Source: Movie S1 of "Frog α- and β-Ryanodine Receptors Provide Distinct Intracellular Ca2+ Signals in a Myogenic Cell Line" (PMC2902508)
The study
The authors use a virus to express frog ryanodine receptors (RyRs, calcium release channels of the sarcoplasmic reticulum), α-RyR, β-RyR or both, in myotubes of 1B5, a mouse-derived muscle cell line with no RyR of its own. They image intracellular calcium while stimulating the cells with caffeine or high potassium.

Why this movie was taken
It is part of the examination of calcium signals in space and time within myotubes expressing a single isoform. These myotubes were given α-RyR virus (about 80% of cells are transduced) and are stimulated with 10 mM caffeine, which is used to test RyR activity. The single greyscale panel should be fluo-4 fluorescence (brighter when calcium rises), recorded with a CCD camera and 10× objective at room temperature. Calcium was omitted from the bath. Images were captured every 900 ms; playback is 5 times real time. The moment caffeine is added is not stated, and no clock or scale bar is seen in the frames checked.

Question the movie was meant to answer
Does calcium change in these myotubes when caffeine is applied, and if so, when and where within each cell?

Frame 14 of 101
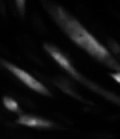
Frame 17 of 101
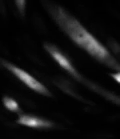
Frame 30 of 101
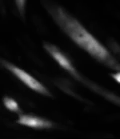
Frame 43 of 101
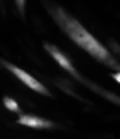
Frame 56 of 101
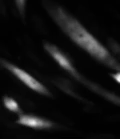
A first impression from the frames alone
The focus seems to lead its surroundings both when calcium rises and when it falls. At frame 14 the focus already stands out while the adjoining half is still climbing, and that half catches up over the next few frames. At frame 65 the focus has lost most of its prominence while the half around it is still clearly raised. My notes explained the focus as a thick or dye-rich spot, because both regions reach about 3.5 times rest. Thickness scales brightness but cannot make a spot both rise and fall earlier. Leading on both edges suggests a cytoplasmic domain with dense α-RyR and dense SERCA close together, so release and reuptake are both fast there. The alternative is two overlapping cells with different kinetics. The lead is about one frame and was judged by eye.

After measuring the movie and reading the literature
One muscle-cell spot responds to caffeine first
In one of five cultured muscle cells measured, the brightest spot rose about a third to three quarters of a second before nearby parts of the cell when caffeine arrived, but it fell together with them, and its lead was much smaller when the same cell was stimulated with potassium.

The tests that would name a cause (RyR, SERCA, membrane or nuclear label, a bath caffeine record, a repeat run) cannot be done on these files, and one test of my own reading, a common caffeine sweep across the field, came out negative.

Caffeine opens ryanodine receptors directly; high potassium opens alpha-RyR through the voltage sensor. The first reader saw a bright focus in one short myotube seem to lead both when calcium rose and when it fell, and proposed a domain dense in release channels and pumps.

The rise lead is seen in 1 of 5 cells measured. The focus reaches half at frame 13.89, the end half at 14.45 and the part between at 14.58; shift fitting gives a smaller 0.30-0.54 frame. This is interpolated within 0.9 s frames, and slow plateau creep in the neighbour inflates it. In the other four cells the brightest peak leads by -0.11 to +0.11 frame.

The fall lead is not there over the adjoining half: half-fall is 65.18, 65.06 and 65.21, and the focus/end-half ratio rises slightly at frame 65. The eye caught the contrast with the far half, which had barely risen.

Movie S2 is the same myotube under potassium, at 300 ms. The lead over the end half is gone (-12 to 0 ms); over the part between it is 13-82 ms, against 0.52-0.78 s with caffeine. Scaled to rise time it is still 0.04-0.28 there, against 0.47-0.70, so it is reduced, not abolished. Early potassium release in the focus (F/F0 2.40) matches the end half (2.45) but exceeds the part between (2.07). This argues against a specially dense alpha-RyR patch relative to the end half, and simultaneous falls argue against dense SERCA.

The cause is untested. Small differences in caffeine access or sensitivity during wash-in fit best. Against this, onset gradients share no direction across cells, and onset maps partly agree between caffeine and potassium (correlation 0.55 here, 0.73-0.86 elsewhere), so part of the order belongs to the cell and not to caffeine. Overlapping cells or a nucleus remain open. Brightness of the focus is mostly thickness or dye.

The paper calls alpha-RyR release uniform; all six figures were opened and none compares regions within such a cell, apart from the Fig 4A line scan. Within-cell timing differences are known in neurons (PMC9795003). What is left is a small, single-cell qualification of 'uniform'. Caffeine with a flow dye at 20-50 ms per frame, flow reversed, would decide.

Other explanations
(1) Dense alpha-RyR plus dense SERCA (first reader): under 5%. Needs an earlier fall: absent over left and mid in S1, and near-simultaneous in S2 (147.96, 148.02, 148.15). Needs faster K+ release: F/F0 2.40 in the focus against 2.45 left, though mid is lower at 2.07. No RyR or SERCA label in this cell, so density is untested.
(2) Overlapping cells or compartments: about 20%. The far half is weak and late under both stimuli (F/F0=1.5 at S2 frame 56.8 against 52.2; S1 28.1 against 13.1), as expected of a poorly transduced or separate cell at ~80% transduction. Whether the focus lies in its own cell was not testable at 10x without a membrane label.
(3) A nucleus lagging in the part between: about 10%. A residual K+ lag of 13-82 ms over mid fits some diffusion delay, but caffeine gives 0.52-0.78 s there. No nuclear label.
(4) Display, codec, plateau creep or thickness alone: about 10%. Creep contributes, but the lead is present at frame 13 and at fixed low F/F0.
(5) A mixture or other: the remainder.

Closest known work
Nearest opened: PMC2902508 (source, opened): same movie, calls release uniform and instantaneous, does not compare regions in an alpha-RyR cell. Nearest of the same kind: PMC9795003 (opened as passages): region-by-region delays in cultured hippocampal neurons under field stimulation and KCl, up to 1 s between dendrite and sub-membrane region. Same: within-cell timing differences on a sub-second scale. Differs: neurons, calcium entry, delay present under depolarisation. PMC6107030 (opened as passages): atrial model where local RyR2 and tubule layout alters regional time to peak and release sites; not caffeine wash-in. PMC6373492 (opened as passages): nuclear calcium follows cytoplasm by diffusion; basis for the nucleus rival. PMC13297114, PMC7769825: abstracts only, frog sparks. Left as new: only that one alpha-RyR myotube shows a caffeine rise order larger than its K+ order.

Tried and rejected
Fall lead by half-time, shift fit, ratio and profile: none over the adjoining half. Lead at four other bright peaks: none comparable. A bath sweep seen as a common gradient direction: not found. Sampling-rate explanation: S2 resampled to 900 ms gives no lead over left; over mid up to 0.22 s in one of three phases. My earlier 'tip is equally early' is narrowed: by half-rise and shift fit the tip leads slightly, by fixed F/F0 under caffeine it trails by 0-0.18 s, and under K+ it leads by 0.05-0.09 s. S2 clips near 200 in the focus from frame 54, so only earlier crossings and late washout count. Dark-spot motion check inconclusive. Positive control: S3 points along one needle-shaped cell rise about frames 5-11. Not possible here: nuclear, membrane, RyR or SERCA labels, bath caffeine record, repeat caffeine run. Literature searches found no direct match.

